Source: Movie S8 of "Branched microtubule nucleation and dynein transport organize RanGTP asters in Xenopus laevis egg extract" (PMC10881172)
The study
The authors use meiotic M-phase Xenopus laevis egg extract (cell-free cytoplasm, no intact cells). Adding constitutively active RanGTP triggers microtubule nucleation, including branching from the sides of existing microtubules. They test how this branching and the minus end-directed motor dynein act together on microtubule arrays.

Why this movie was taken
Elongated, branched microtubule arrays called "feathers" were first assembled with RanGTP plus a low dose of the dynein inhibitor vanadate (about 15 min). The extract was then diluted with fresh extract containing RanGTP, bringing the inhibitor below its effective level, quickly squashed between PLL-passivated glass and filmed. Single panel, live spinning-disk confocal, maximum projections. Only fluorescent tubulin is shown (Atto647 in the movie caption, Atto488 in the matching figure legend), apparently with inverted contrast: darker means more tubulin. Stacks every 2 s by the caption; the printed clock runs from 0.0 to about 6.4 min. Scale bar 50 µm.

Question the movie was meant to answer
What, if anything, happens to the shape and microtubule arrangement of individual preformed feathers after dynein inhibition is relieved?

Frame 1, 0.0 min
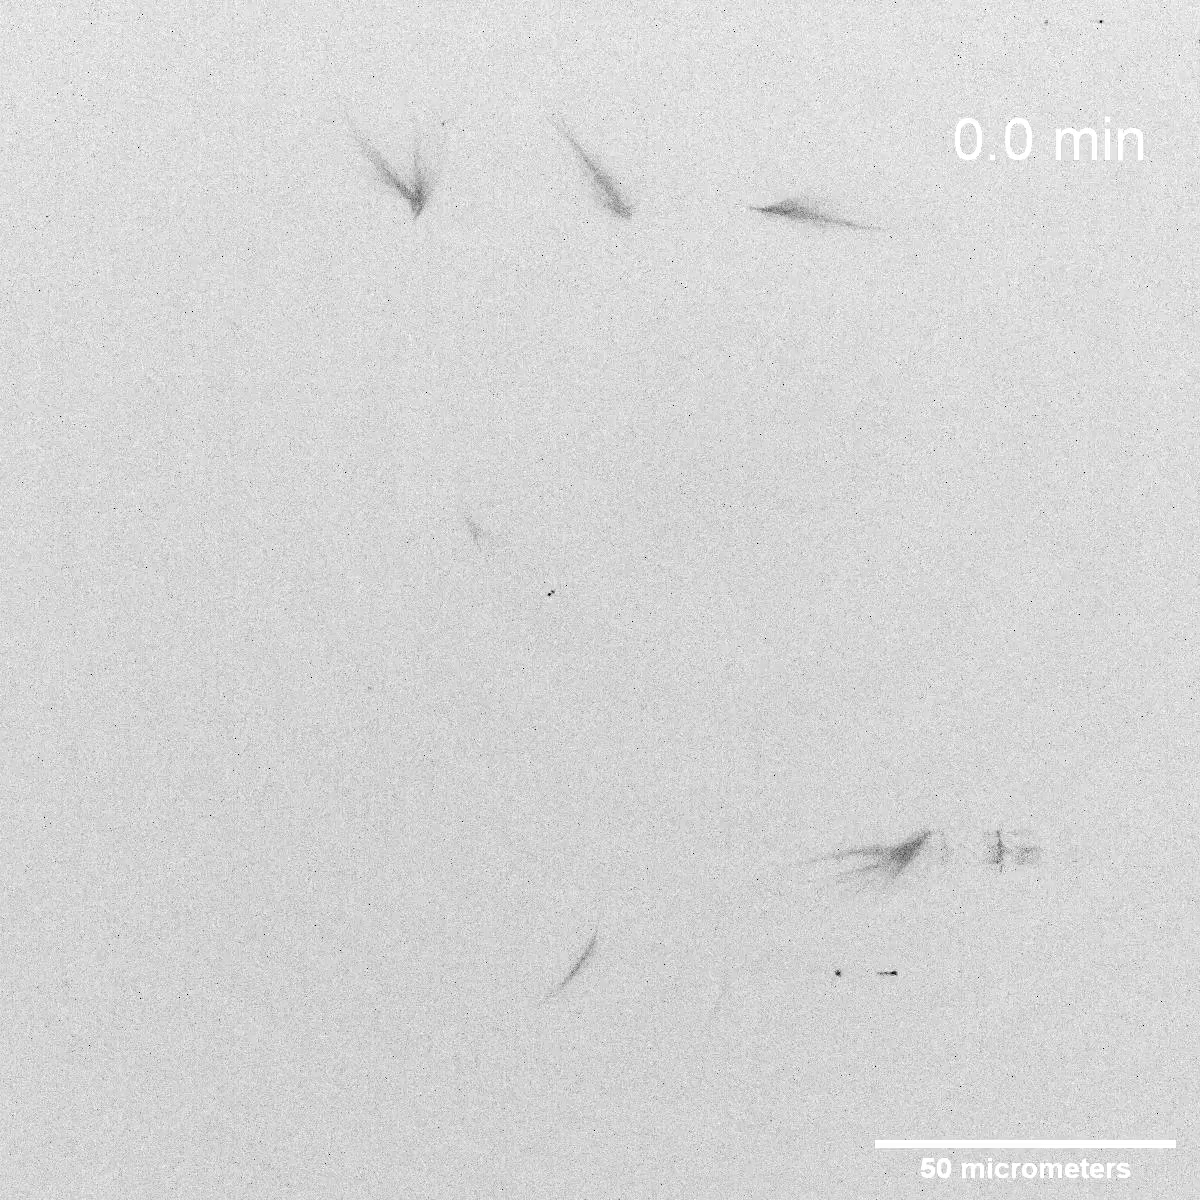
Fluorescent tubulin shows several separate feathers, branched microtubule arrays built while dynein was restrained and now sitting in fresh extract that should be freeing the motor. In this cytoplasm, RanGTP is known to release assembly factors such as TPX2 from importins. Augmin then recruits γ-tubulin ring complexes to the sides of existing microtubules, and daughters grow at shallow angles with the mother's polarity. Repeated branching therefore yields a polarized fan, with plus ends leading outward. Dynein, known to work with partners such as dynactin and NuMA, normally carries microtubules along their neighbours and gathers minus ends into poles. Vanadate blocks its ATPase, though not with perfect specificity.

The larger feathers are roughly 15–25 µm long, and most have a dense, narrower end from which tubulin thins into fine, splayed tips, as in the large array with several trailing strands. The dense end is probably richer in minus ends, but tubulin alone cannot show polarity. One array is already V-shaped, its two arms meeting at a compact vertex; this could be branching geometry or early dynein focusing, since dilution and squashing preceded clock zero. The test is whether dynein now draws the minus ends together and reshapes each feather, while RanGTP may keep adding branches.

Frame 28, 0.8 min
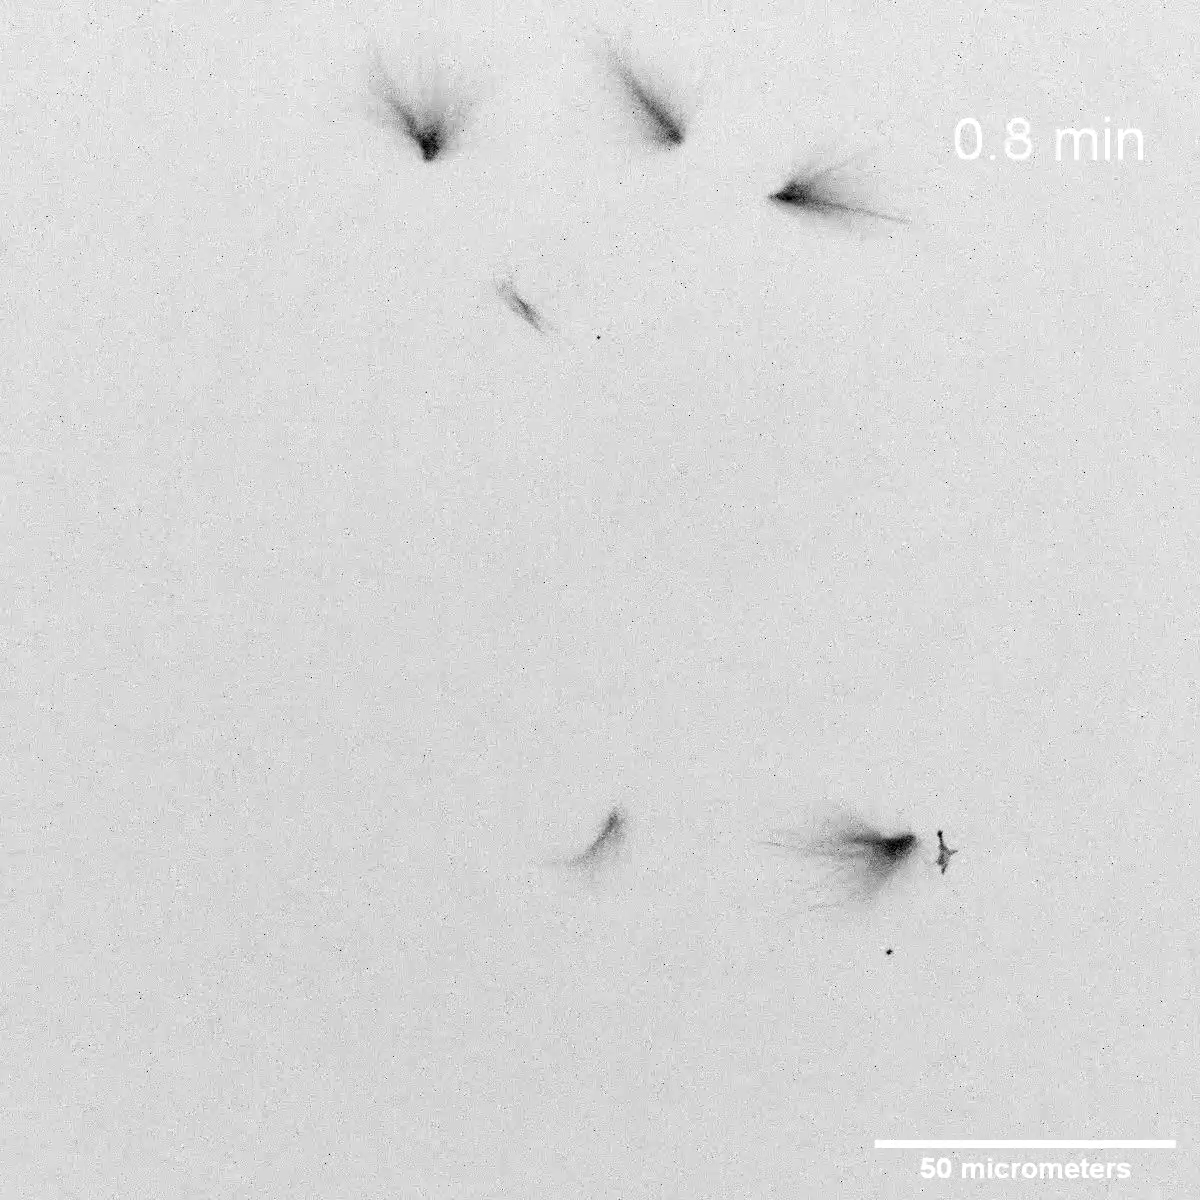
The feathers are filling out into fans while their dense ends tighten, as expected if branching continues and dynein has begun gathering minus ends. In the V-shaped array, microtubules now fill the gap between its arms and the vertex is a compact, tubulin-rich spot. The right upper feather, a narrow streak before, has opened into a fan from a sharp point, and the large feather has widened by about two-thirds.

Branching adds mass, but its shallow angles alone favour narrow arrays; dynein hauling daughters' minus ends toward a common focus would probably swing their plus ends outward. The change is gradual, and plus-end growth, about 8 µm/min in vanadate-treated branched networks (PMC6519983), could supply the new tips. The debris beside the large feather does not darken, so a contrast change does not explain the added tubulin signal.

The response is uneven: the middle upper feather remains elongated, and the small central one lengthens without a clear focus. Extract flow carries the small central array nearly 40 µm along with a neighbouring particle, and shifts the middle upper and lower small feathers by about 15 and 23 µm, while the large and right upper feathers hardly move. These journeys are not motor transport within the arrays.

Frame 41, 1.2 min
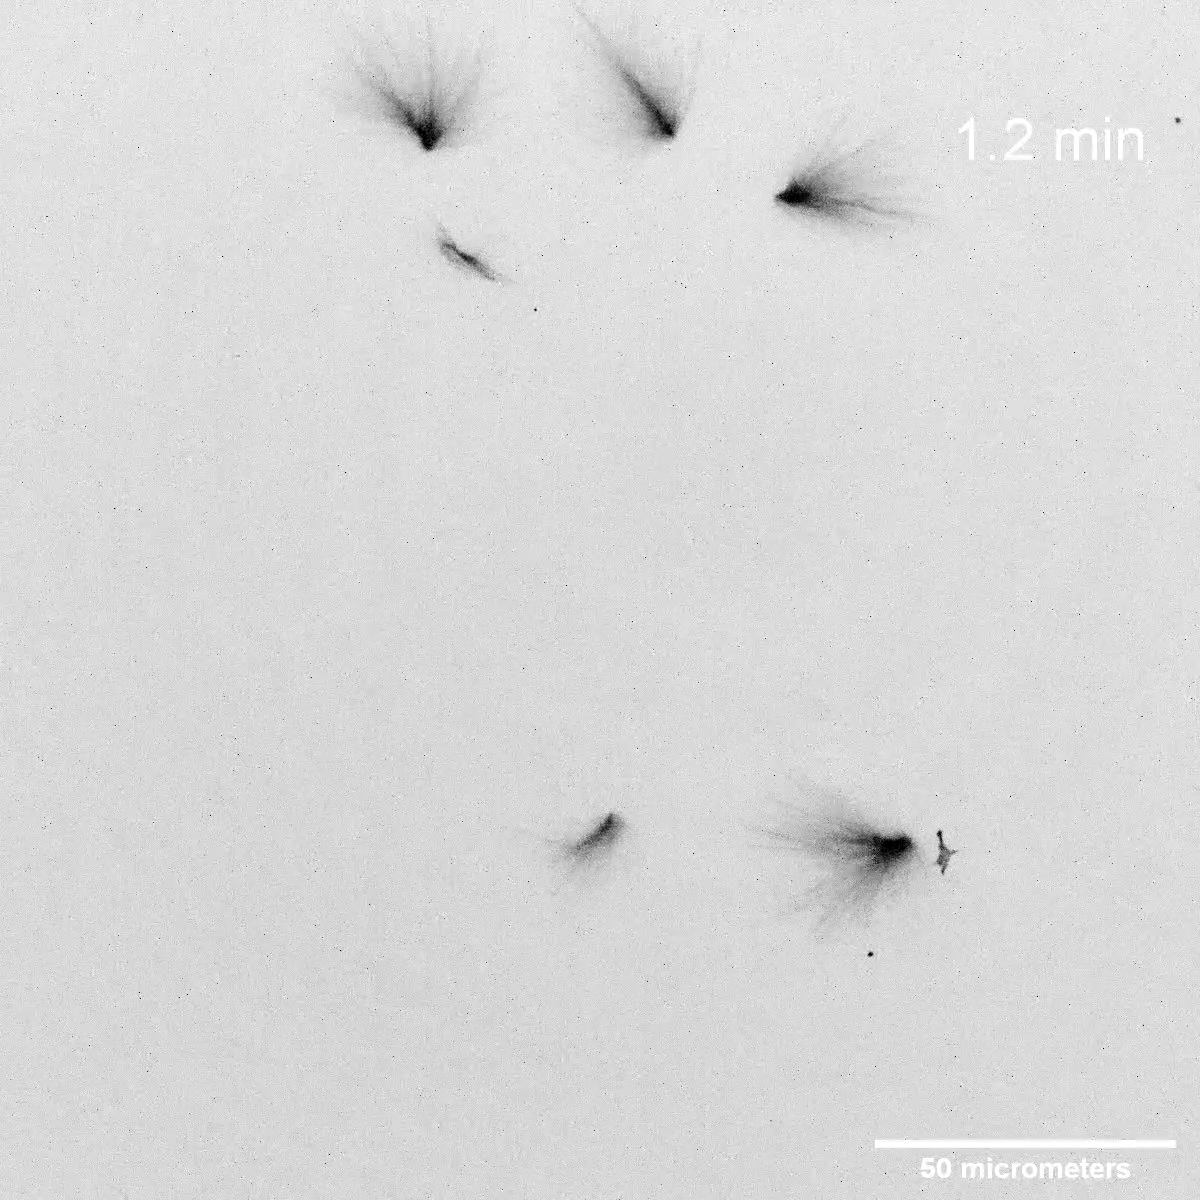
Dynein's focusing now appears to be spreading to feathers that lagged, while branching keeps adding microtubules. The middle upper feather, elongated at 0.8 min, still has a dominant shaft but now sends faint strands out on both sides of a compact end. The V-shaped array has opened from roughly 120° to 140°, with many fine strands radiating from its vertex. The right upper and large feathers are also fuller. New plus-end growth can fill these fans, but because daughters branch at shallow angles, the broad spread around a persistent focus suggests that motors are also pivoting microtubules about gathered minus ends. Individual sliding is not resolved, so this remains an inference.

Focusing is incomplete in places: the large feather's dense end is still blunt, and the lower small feather has consolidated into a short bar with splayed tips. The small drifting array has a denser core but no single pole, perhaps because it has fewer microtubules for dynein to crosslink or a mixed polarity.

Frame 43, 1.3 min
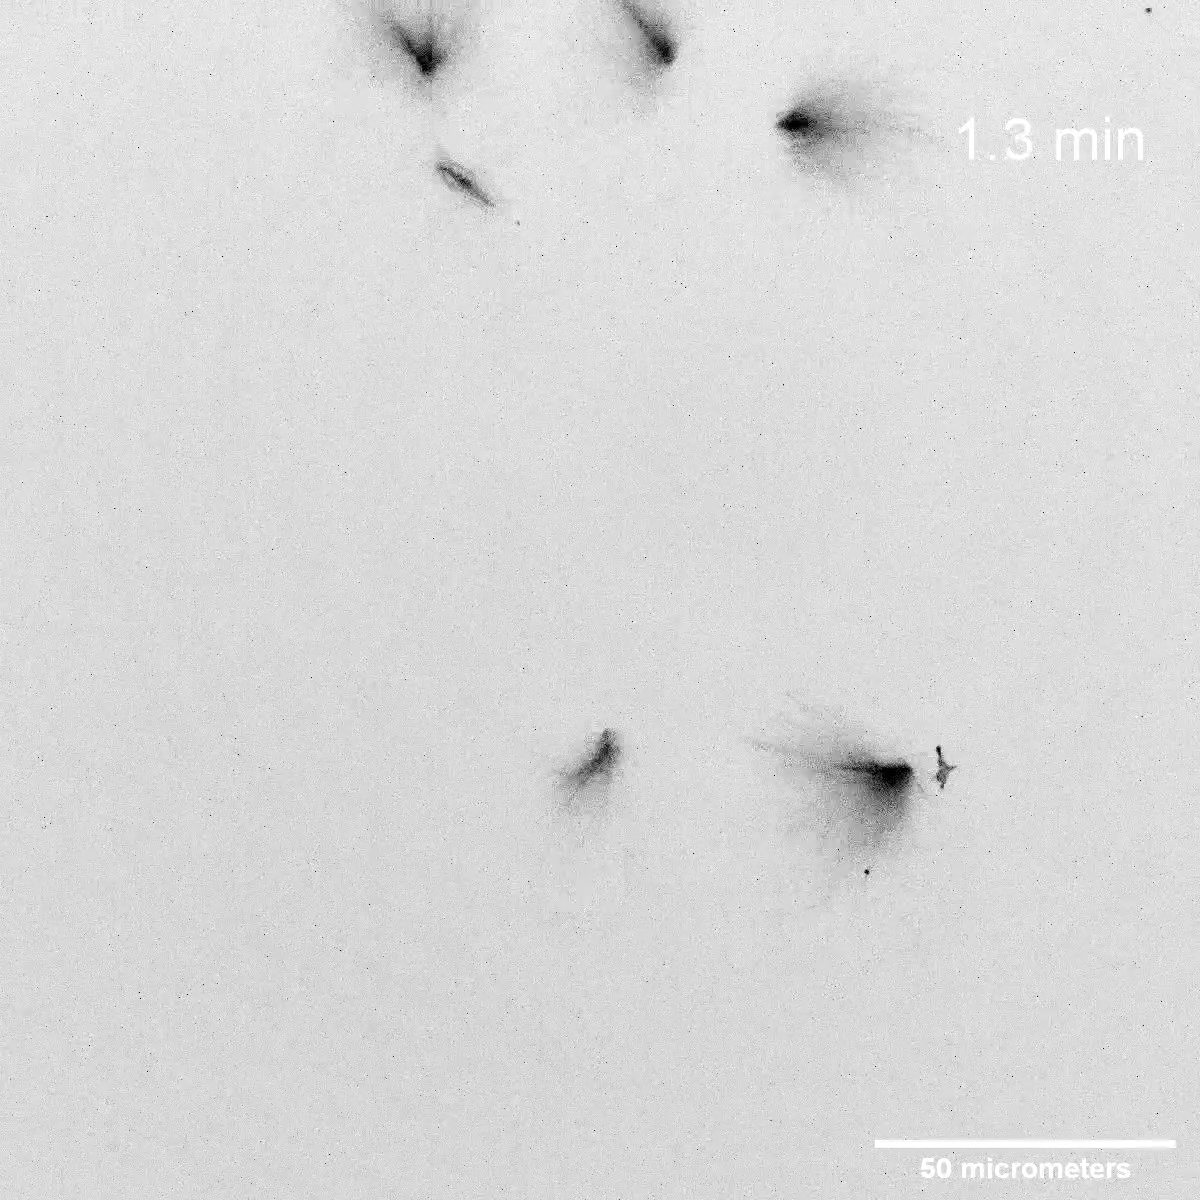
The feathers show no clear new reorganization over these few seconds; their dynein-focused architecture mainly persists. Every array and the debris beside the large feather jump about 12–14 µm in the same direction while keeping nearly the same spacing, so the field was probably repositioned. Dynein, which pulls on microtubules within each array, would not carry separate feathers and debris together.

At roughly 8–10 µm/min, plus ends would add only about half a micrometre in this time. The hazy strands on one flank of several feathers, most obvious beside the large and right upper ones, are therefore not a burst of branching: during the jump each array is recorded two or three times along the direction of movement, so displacement within one stack produces the haze. The small central array now looks like two strands enclosing a gap, which probably has the same cause, and it still lacks a single pole.

The compact ends of the V-shaped and right upper arrays survive the jump intact, which fits minus ends held together by crosslinks, probably dynein with NuMA, although tubulin alone cannot identify the linkers. The large feather's dense end remains blunt, so its focusing is still incomplete.

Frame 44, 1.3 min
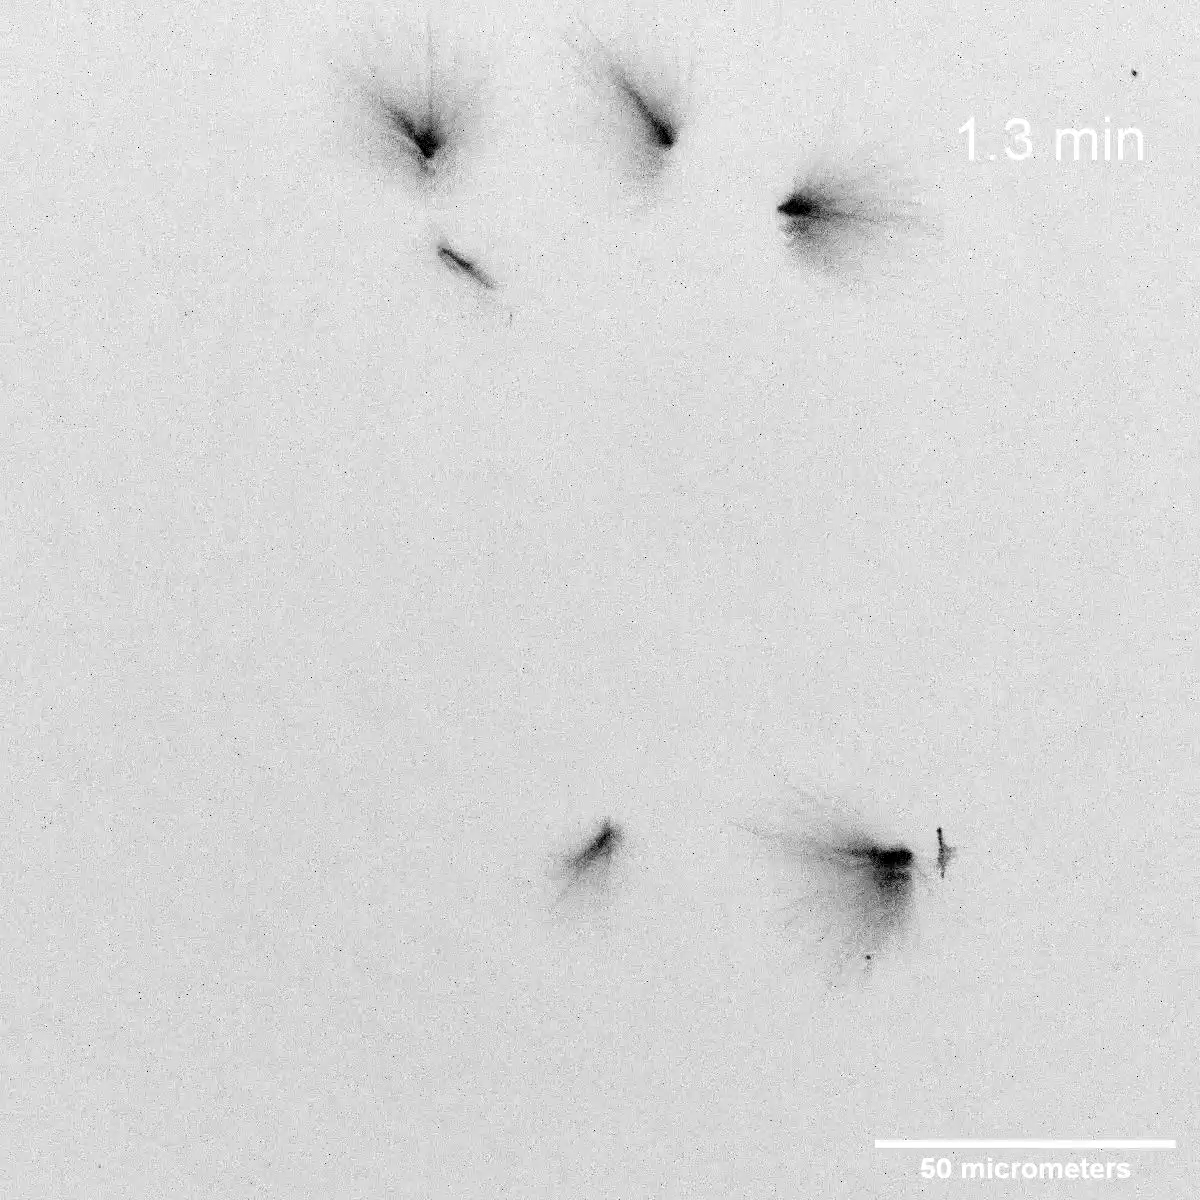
The feathers still show no resolvable remodelling within about two seconds, but their splayed organization is clearer. Every array and the debris shift together by about 14 µm, now back the opposite way, again pointing to movement of the whole field rather than dynein transport. Fine strands now stand out across the large feather and around the V-shaped array's vertex, where one straight strand runs between the arms. These are probably microtubules or thin bundles already present but blurred before, since plus ends could add only about 0.3 µm in this time.

The small central array is a single narrow bar again, so its apparent gap was indeed an imaging effect. It still has no fan or pole, showing that dynein release has not yet reorganized it visibly. The large feather's dense end now looks split into two bands, but the debris has changed shape too, so movement during the stack could explain this. Later frames must show whether these are two minus-end clusters that dynein has yet to merge.

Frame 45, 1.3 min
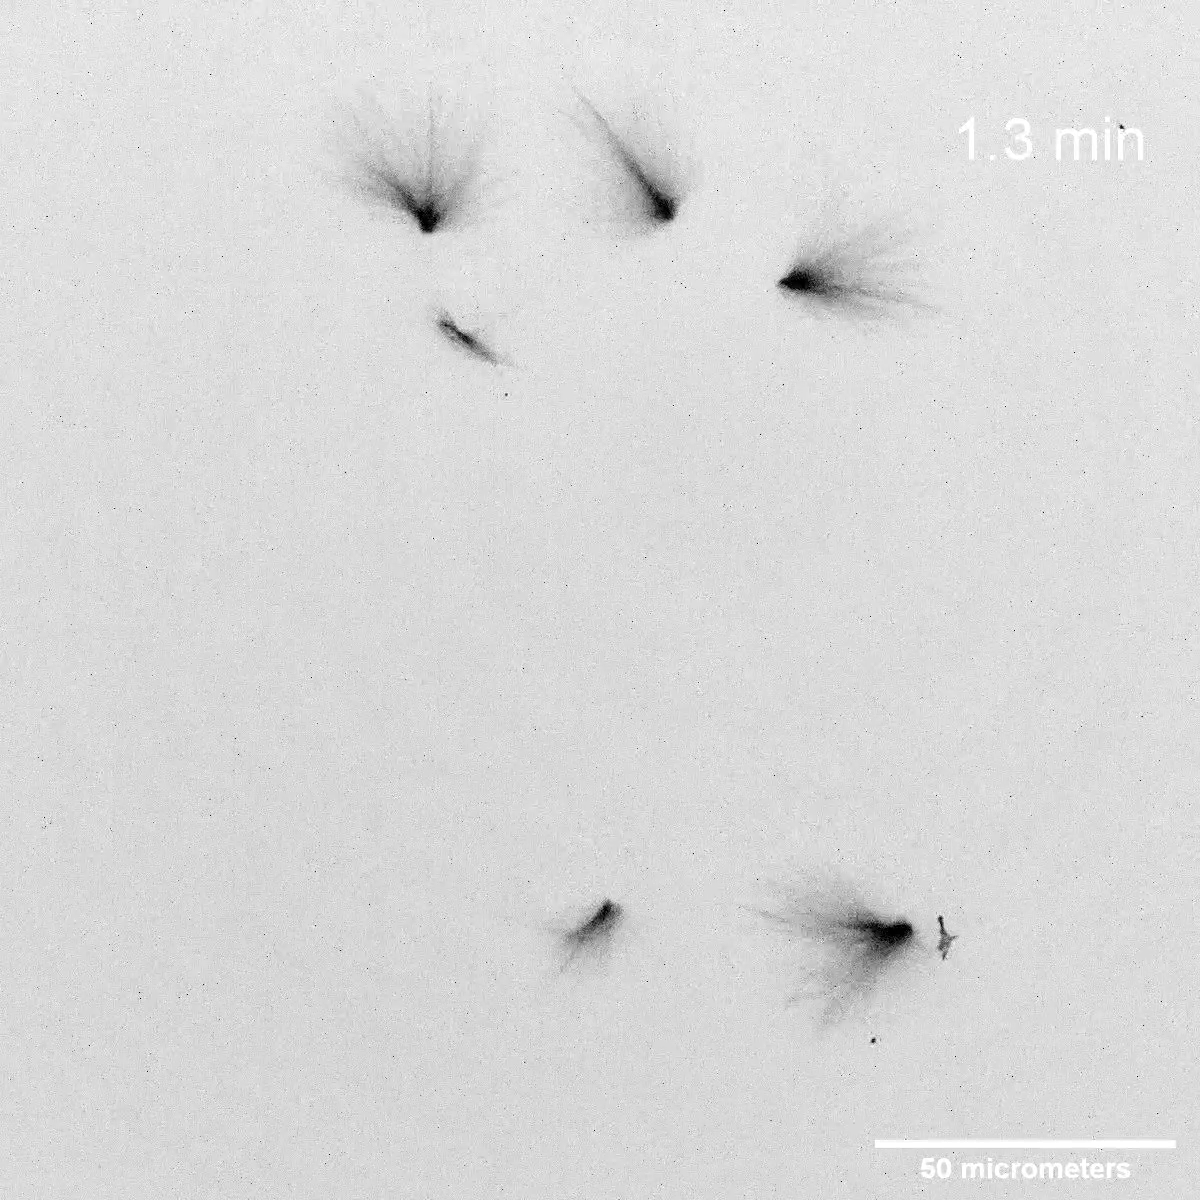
The feathers do not visibly remodel in these few seconds, but a sharper view shows how far dynein-dependent focusing has probably gone. All the arrays and the debris shift together by about 12 µm, so the whole field moved again. With less smearing through the stack, the haze below several dense ends disappears. The large feather's dense end is now one blunt, continuous mass, so the two bands in my last note were an imaging effect, not two minus-end clusters awaiting merger.

The V-shaped and right upper arrays keep compact vertices with strands spread widely on one side. This suggests gathered minus ends with plus ends outward: half-aster-like fans, not yet full radial asters. The middle upper feather retains a dominant shaft with sparser microtubules alongside. The small central array shows faint splayed strands at one end but no pole; its microtubules may be too few, or too mixed in polarity, for dynein to focus quickly.

